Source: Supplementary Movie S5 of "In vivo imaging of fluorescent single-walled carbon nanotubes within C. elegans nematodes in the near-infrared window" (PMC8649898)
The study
The authors feed DNA-wrapped single-walled carbon nanotubes, which fluoresce in the near-infrared, to C. elegans to test them as probes for imaging inside living worms.

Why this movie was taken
It is part of the biocompatibility tests. Synchronized adult N2 (wild-type) worms were placed on agar (NGM) plates spread with 0.5 mg/L (GT)15-nanotubes and filmed after 24 hours of exposure. A matching control movie shows worms on plates spread with 0.1 M NaCl. This is a single brightfield panel in greyscale, taken on an inverted microscope with a 20x objective; there is no fluorescence channel, so the nanotubes are not displayed. The clock printed in the frames runs from 0 to 1977 s (about 33 min). Many frames are repeats: about 450 of 1349 are distinct. Scale bar 100 µm.

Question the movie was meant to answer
How do worms move after 24 hours of exposure to the nanotubes, for comparison with unexposed control worms?

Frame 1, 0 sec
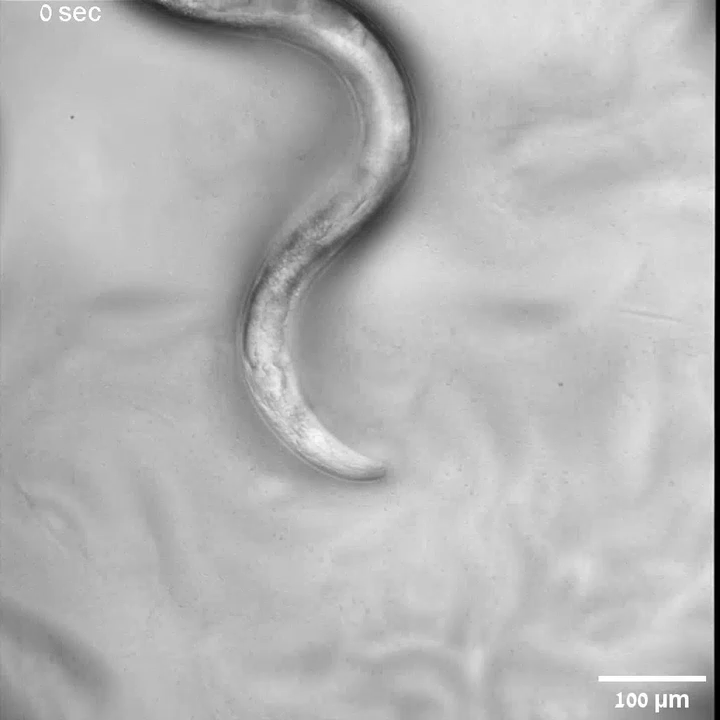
A wild-type adult *C. elegans* lies on agar, where it normally crawls on its side by passing dorsoventral bends along the body. Cholinergic motor neurons contract the body-wall muscle on one side while GABAergic neurons relax the muscle opposite. The pressurized body cavity and elastic cuticle turn that imbalance into a bend, and proprioceptive feedback helps carry the bend along the body, pushing against the agar surface. The worm feeds by pharyngeal pumping, so nanotubes spread on the plate would be expected to enter the gut lumen. The experiment asks whether 24 hours of such exposure disturbs locomotion, which depends on neurons, muscle and energy supply all working; the nanotubes themselves cannot be seen here.

At time zero, the worm holds smooth, alternating bends, the posture of a crawling animal, with no kink or local collapse in the part in view. The blunt, rounded free end is probably the head, since an adult hermaphrodite's tail tapers to a fine whip. The dark, granular tissue farther back is probably intestine, whose cells store fat and carry gut granules. The rest of the body lies outside the field. A single frame cannot show whether the bends are travelling, so speed and direction remain open.

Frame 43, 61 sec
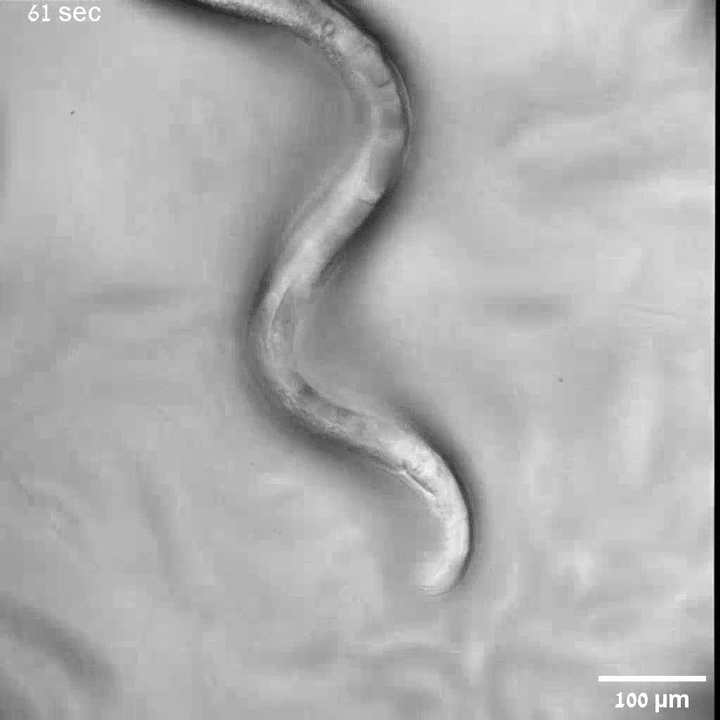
The worm is crawling slowly with its blunt end leading, so the bends noted earlier are indeed travelling. The mid-body bends stay almost fixed on the agar while tissue threads through them. The folded structure behind the leading end has moved along the track by roughly 150 µm, about 2–3 µm/s. In the worm's own frame, each bend therefore passes rearward, as expected when proprioception makes each motor segment copy the one ahead, with little slip.

The leading tip first extends in the old curve, then from about 22 to 30 s flips to the opposite side, deepening into a hook as dorsal and ventral muscle dominance swaps. Its leading position fits a head moving forward, though the pharynx is not clear. The newly exposed clear, boxy compartments are probably oocytes.

Wild-type adults usually crawl tens to hundreds of µm/s, so this is sluggish, but pattern generation still works. Nanotubes, handling or quiescence could all explain it.

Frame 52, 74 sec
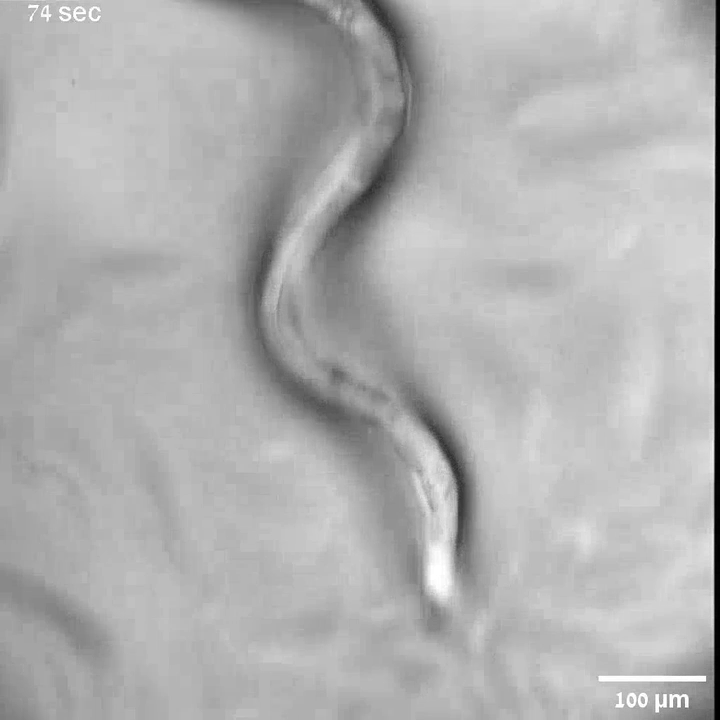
The worm keeps creeping in the same direction while its leading end relaxes from a hook into a nearly straight line. Against marks in the agar, since the whole field shifts, the folded structure and the dark gut-like patch have advanced about 30–50 µm in 13 s, roughly the same 2–4 µm/s as before. The mid-body bend stays in place on the agar, so tissue still threads through it with little slip.

Most of the hook opens by about 66 s, and the end is almost straight by 70 s. Muscle on the inside of the curve has probably released, or the opposite side has pulled harder; so far no new opposite bend has formed. The bright tip may be tilted out of focus.

The slit-like fold lies roughly 100–150 µm behind the tip, with granular, gut-like tissue beginning beyond it. That is where an adult's pharynx ends and its intestine starts, so the leading end is probably the head, although the pharynx itself is not yet sharp. The end is also blunt rather than drawn out into a tail whip.

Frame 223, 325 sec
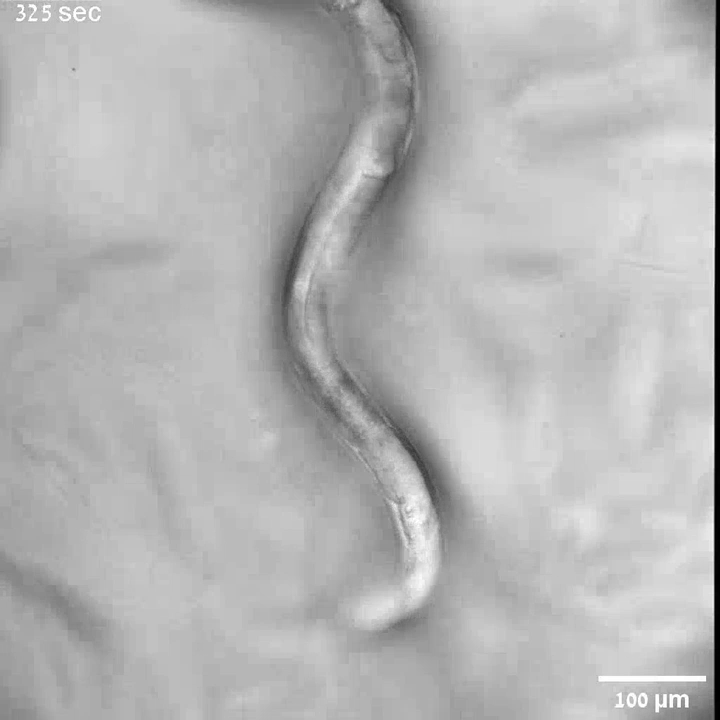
The worm keeps crawling forward at about 2 µm/s, carrying its leading end beyond the field, then nearly stops for about half a minute before switching into reverse. A fold beside the oocyte row advances until about 242 s and barely moves until about 277 s. It has slipped back some 35 µm by 286 s, and then retreats roughly 270 µm by 325 s, about 7 µm/s on average and up to about 10. The body backs along nearly the same curves, and the reappearing tip hooks opposite to its outward turn.

In other work, reversals begin when command interneurons such as AVA shift drive from B-type to A-type motor neurons, so waves run tail to head. That switch probably happened here; its trigger is unknown. The faster retreat suggests the slow advance was not a hard limit set by muscle.

The rounded structure about 150 µm behind the tip, with granular intestine just behind it, fits the pharyngeal terminal bulb. This makes the leading end very probably the head.

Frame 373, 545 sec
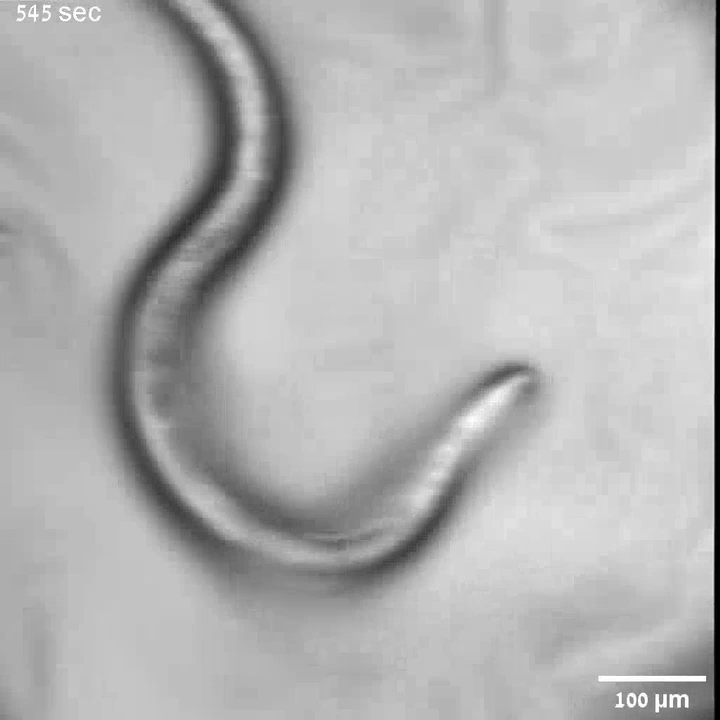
The worm keeps backing up overall, but in short bursts separated by pauses and one slow forward creep, so backward command drive to A-type motor neurons probably comes and goes. It hardly moves until about 338 s, withdraws quickly by about 350 s, pauses, and withdraws again around 369–382 s and 405–415 s, at roughly 8–12 µm/s each time. From about 418 to 457 s the terminal bulb instead creeps forward by some 40 µm. Then the worm pulls back about 150 µm between 466 and 480 s, at 8–16 µm/s, leaving only its anterior end in view.

The head hooks to one side at 360 s and to the other by 400 s, taking on the curvature of each successive bend as the body slides back through it. This fits tail-to-head waves arriving at the head. It is nearly straight at 435–470 s and curves again by 510 s.

An oval structure about 150 µm behind the tip at 400 s supports the terminal bulb reading. From about 519 s the view moves after the worm, so the body's reappearance does not show forward crawling. The same head end stays in sight through that move, in front of a deep mid-body bend.

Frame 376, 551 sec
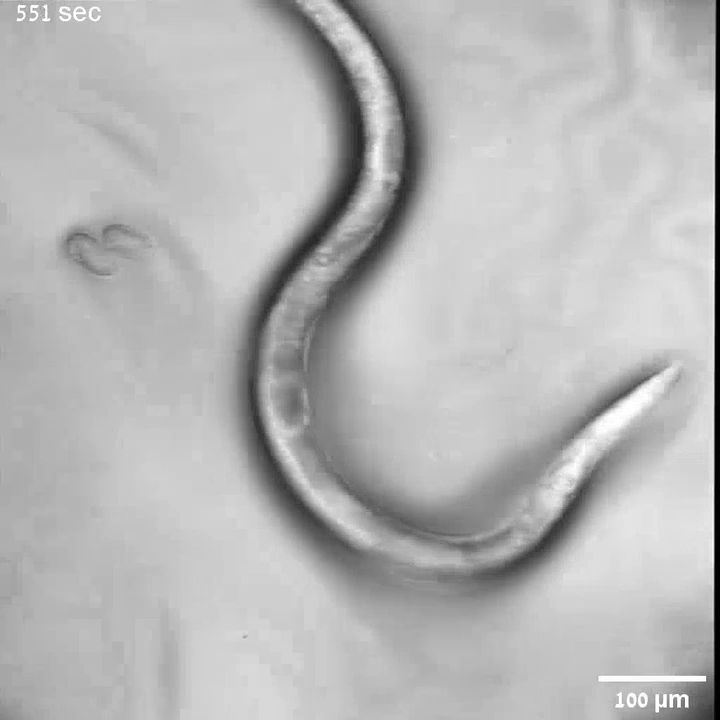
The worm holds essentially the same posture over these 6 s. Its two opposing bends and straighter free end shift across the field together with marks in the agar, so the large displacement is movement of the view rather than crawling. Creeping at 1–2 µm/s would cover only 6–12 µm and cannot be excluded. Dorsal and ventral muscle probably keep a steady imbalance in each bend, with the cuticle and agar helping hold the shape, but such a short interval cannot separate a pause from slow crawling.

Sharper focus shows dark, boxy compartments, probably oocytes or young eggs, in a row along the inside of the deep bend. The row begins roughly 500 µm behind the tip and looks orderly. The free end narrows toward its tip, but it is the same end that was followed while the view moved, so it is very probably still the head. The deep bend therefore lies in the front half of the body, where the end of a reversal or the start of a turn could have produced it; posture alone cannot say which.

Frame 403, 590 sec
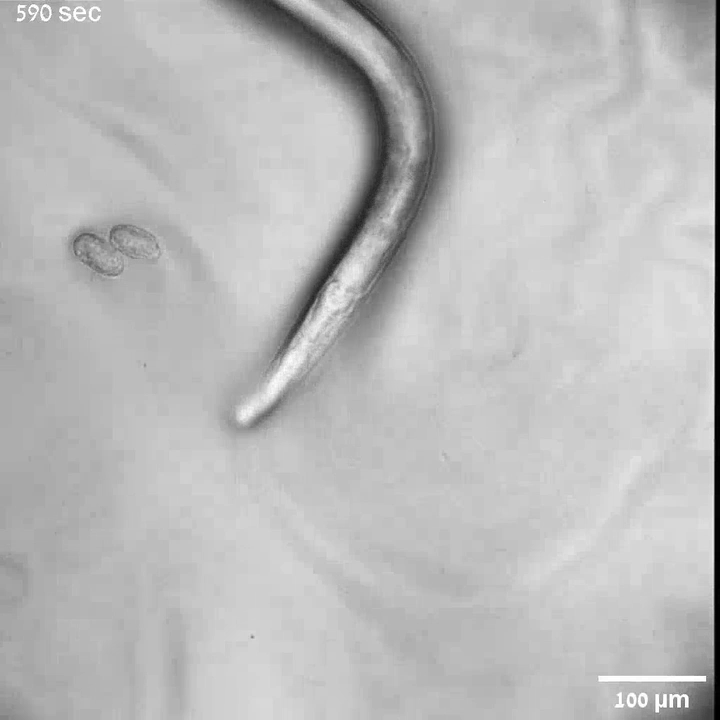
The worm is withdrawing along its own path and speeding up: the end of the oocyte row moves at about 6 µm/s at first and about 15 µm/s by 568 s, and the head tip retreats at roughly 20 µm/s by 590 s. Its bends stay nearly fixed on the agar while tissue threads through them, leaving a shallow curved groove where the deep bend lay, so muscle bending converts to travel with little slip.

The free end looks blunt, with a folded, bulb-like structure about 145 µm behind it, matching the earlier terminal bulb. The worm is therefore moving tail-first, a reversal probably driven through A-type motor neurons, and fast enough that each part of the head inherits the curve the body has just left.

The acceleration shows that the earlier slowness was not a fixed limit on muscle. Two ovals about 50 µm long nearby are probably laid eggs, parent unknown.

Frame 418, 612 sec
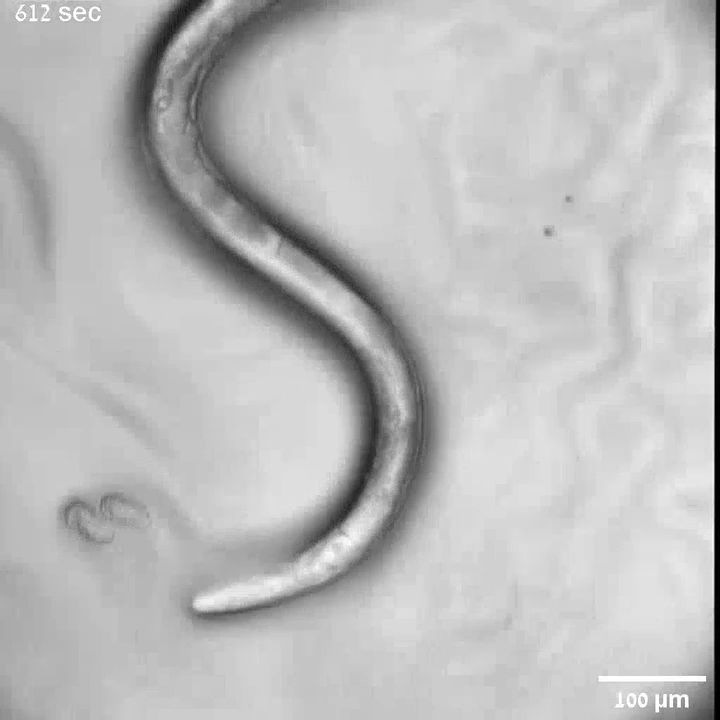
The worm has ended its rapid retreat and paused, while its head keeps swinging. Measured against the eggs, which shift only with the view, the terminal bulb and the deep bend behind it stay nearly fixed. The near edge of the oocyte row, about 500 µm behind the tip, moves no more than a few µm between 603 and 612 s.

The head is straight at 590 s, hooks toward the inside of the body bend by 595 s, bends the opposite way near the tip at 599 s, then swings back more gently to join the body's curve by 612 s. In other work, head motor neurons such as SMD and RMD bend the head independently of the trunk. They are probably active here while the A- and B-type wave is stalled, letting the worm sample its surroundings before choosing a direction.

Such quick, independent swings, with a round bulb visible at 595 s, strengthen the head reading and so the reversal. Neuromuscular control there looks responsive, despite the slow crawling.

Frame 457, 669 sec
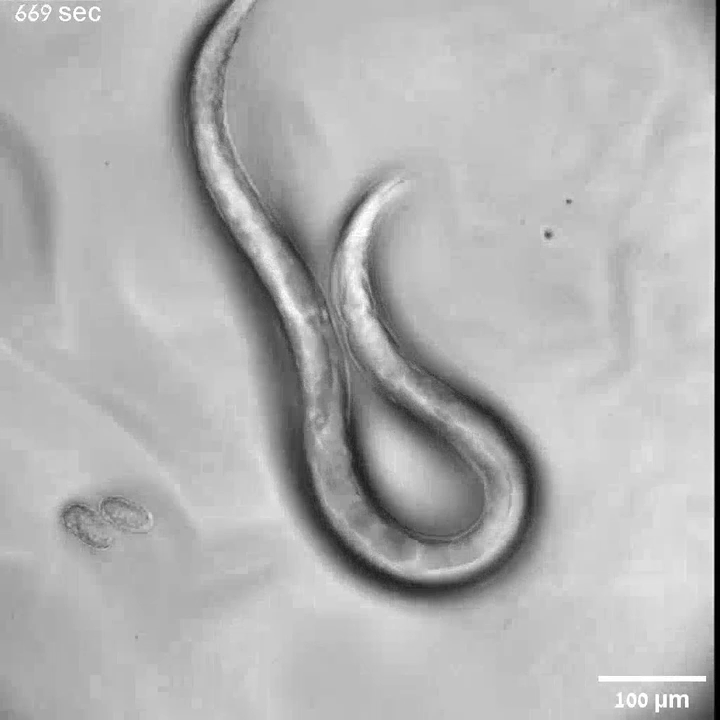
The worm backs up briefly, then switches to forward crawling through a deep, omega-like turn that nearly reverses its heading. The pause noted earlier did not end the reversal: between 612 and 621 s the head and oocyte row withdraw roughly another 80–100 µm. By 630 s the head has swung to the opposite side. The bend deepens from 639 s and folds the head back to the trunk by 652 s, then the head slides alongside it and curves away by 669 s. The loop stays nearly fixed on the agar while oocytes thread into it, at about 10–15 µm/s.

In other work, reversals often end in such turns, with SMD and RIV neurons driving strong, usually ventral, head bending as command drive shifts from A- to B-type motor neurons. That circuit probably acts here, although ventral is not identifiable. The tight bend and fresh counter-bend show muscle can contract strongly and alternate sides after presumed nanotube exposure, though without the control this cannot exclude milder slowing.

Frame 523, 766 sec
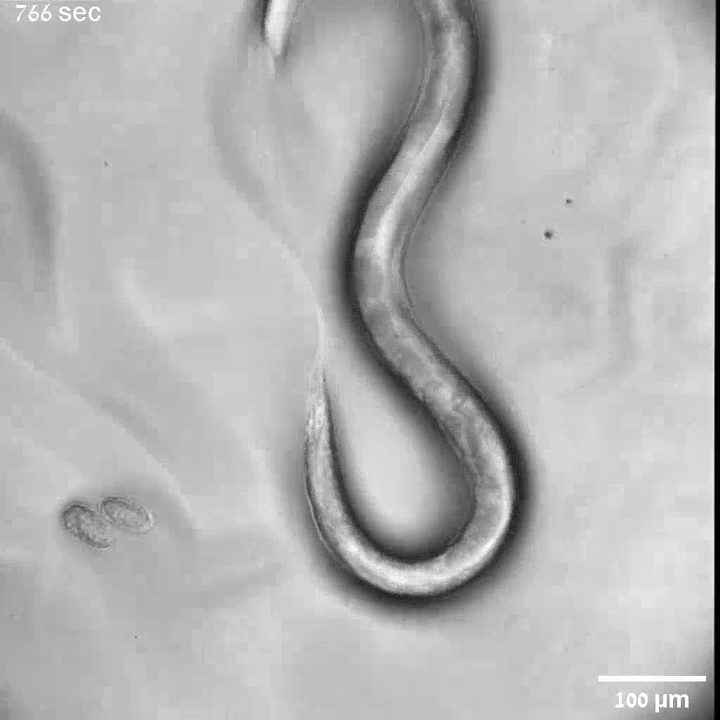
The worm completes its escape from the omega turn by crawling forward, and its tail comes into view to settle the body axis. The trailing end narrows to the fine whip of an adult tail, which strongly supports the head identification and reads the earlier retreat as a true reversal. The loop stays almost fixed on the agar while the trunk and then the tail thread through it, leaving a groove behind, so each posterior segment takes up the bend of the one ahead. Proprioceptive coupling among B-type motor neurons probably drives this.

Speed falls: the head leaves the field at 10 µm/s or more by 687 s, the tail follows at about 3–4 µm/s until 718 s, then at about 2 µm/s. The wave keeps its shape, so reduced forward drive seems likelier than failed coordination, though weaker muscle output or handling remains possible.

By 766 s a bright tip has entered beside the anterior trunk, probably this worm's own head curving back; another worm is not excluded.

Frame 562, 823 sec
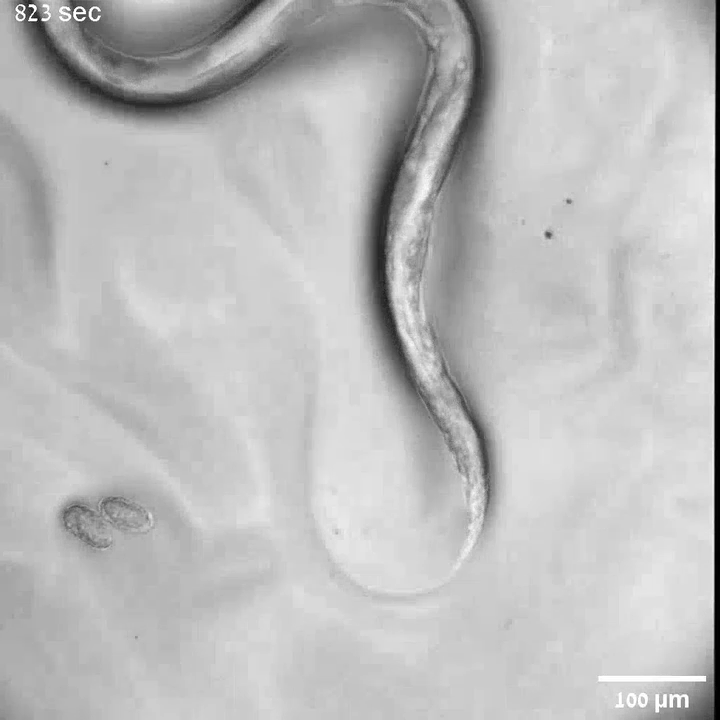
The worm speeds up and crawls forward out of the old loop while its head starts the next bend. Against the stationary eggs, the tail threads about 300 µm around the loop in 57 s, a fairly steady 5–7 µm/s, up from about 2 µm/s. This recovery suggests that forward drive, probably through B-type motor neurons, fluctuates, so the earlier slowing was not a fixed muscle limit.

The tip beside the trunk advances until 775 s, swings outward by 784 s, then curves the opposite way as it leaves the field by 806 s. The body behind it now runs almost continuously into the trunk, supporting the reading that it is this worm's own head. Dorsal and ventral head muscle are probably swapping dominance, and the following segments take up the new bend.

The posterior trunk sits about 15–25 µm inside its former track, so slip is small but not zero. Bending remains coordinated along the visible body, though the crawl is still slow for a wild-type adult.

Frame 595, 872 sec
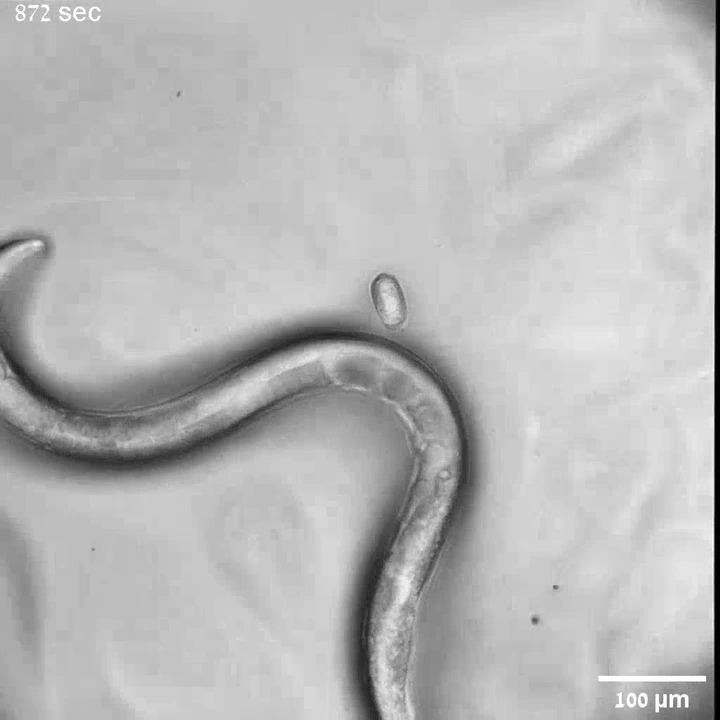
The worm crawls forward a little further, then enters another short reversal. Measured against the eggs, the tail advances at roughly 6 µm/s or more until 832 s, then slows, with little clear progress by 854 s. The front of the oocyte row lies only slightly behind its 832 s position at 859 s, but by 863 s it is some 60–80 µm behind, so much of the retreat is a quick pull of roughly 10 µm/s. By 872 s it has slipped back about another 30 µm, at 3–4 µm/s. Drive has probably passed from B-type back to A-type motor neurons, as before.

The main bend stays fixed on the agar, so tissue again retraces its path with little slip. By 872 s the head, continuous with the trunk, appears as a tight hook beside a deepened anterior bend, through retreat, active head bending or both. Repeated switching suggests functioning command circuitry, though not normal speed.

The egg beside the bend lay outside the earlier view, so its laying was not seen.

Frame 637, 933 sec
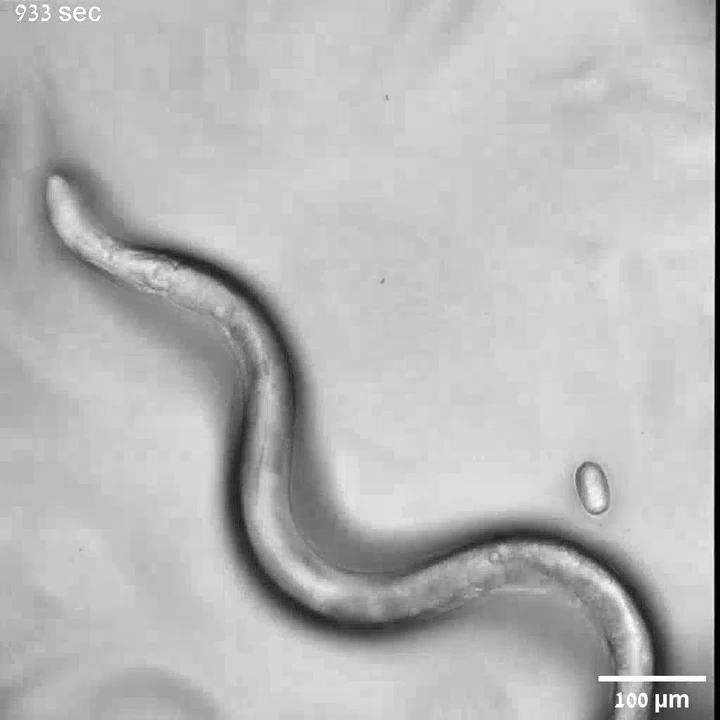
The worm has ended its brief reversal and crawls forward again, laying down a new bend with its head. Measured against the egg, the oocyte row is already advancing by 881 s. A small round vesicle behind it then threads over the bend, covering about 230 µm in 61 s, or 3–4 µm/s. Command drive has probably returned from A- to B-type motor neurons.

The head opens from its hook by 881 s, swings to the other side by 894 s and holds that turn until 925 s, then curls back by 933 s. The following segments keep its turn as a new anterior bend, while the two older bends stay put on the agar, as expected if proprioception passes each bend rearward.

With so little slip, the slowness comes mainly from a low wave frequency: roughly one new bend a minute by the printed clock, against about one full cycle every two seconds reported for crawling on plates (PMC2430527). That could mean weak rhythmic drive rather than poor traction. An unexposed worm filmed with the same clock is also far slower than that, so plate conditions or the clock's scale could contribute as well as nanotubes.

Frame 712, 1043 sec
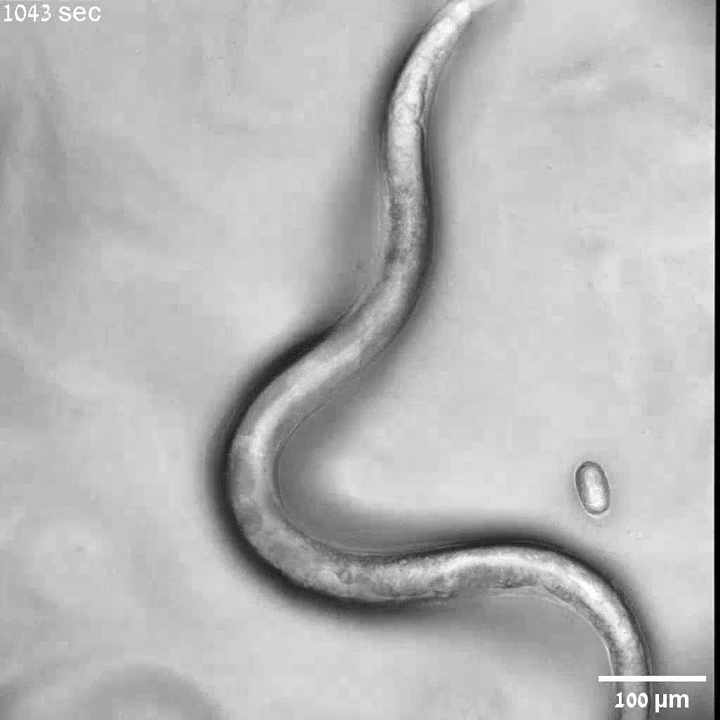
The worm reverses briefly and then re-orients, crawling off on a new heading. After creeping at about 1 µm/s until 942 s, it pulls back quickly: measured against the stationary egg, the region of the terminal bulb retreats roughly 150 µm by 955 s, above 10 µm/s. The bulb is still far back at 969 s, when the head has hooked sharply to one side. By 991 s the head is extending again, and the small round vesicle threads forward at about 4 µm/s, slowing to about 2–3 µm/s by 1043 s.

The hook becomes a deepened anterior bend that stays on the agar while trunk enters it, steering the worm away from its abandoned groove. This reversal-turn resembles the earlier omega turn but is shallower; head-bending neurons such as SMD and RIV probably act as drive passes from A- to B-type motor neurons.

The head bends the opposite way by 1008 s and back by 1043 s, so bends now alternate about every 35–40 s. That is faster than my estimate of one per minute but still slow. A quick reversal between slow forward runs suggests that muscle can go faster than the forward circuit is asking of it; why forward rhythm stays slow, this movie alone cannot identify.

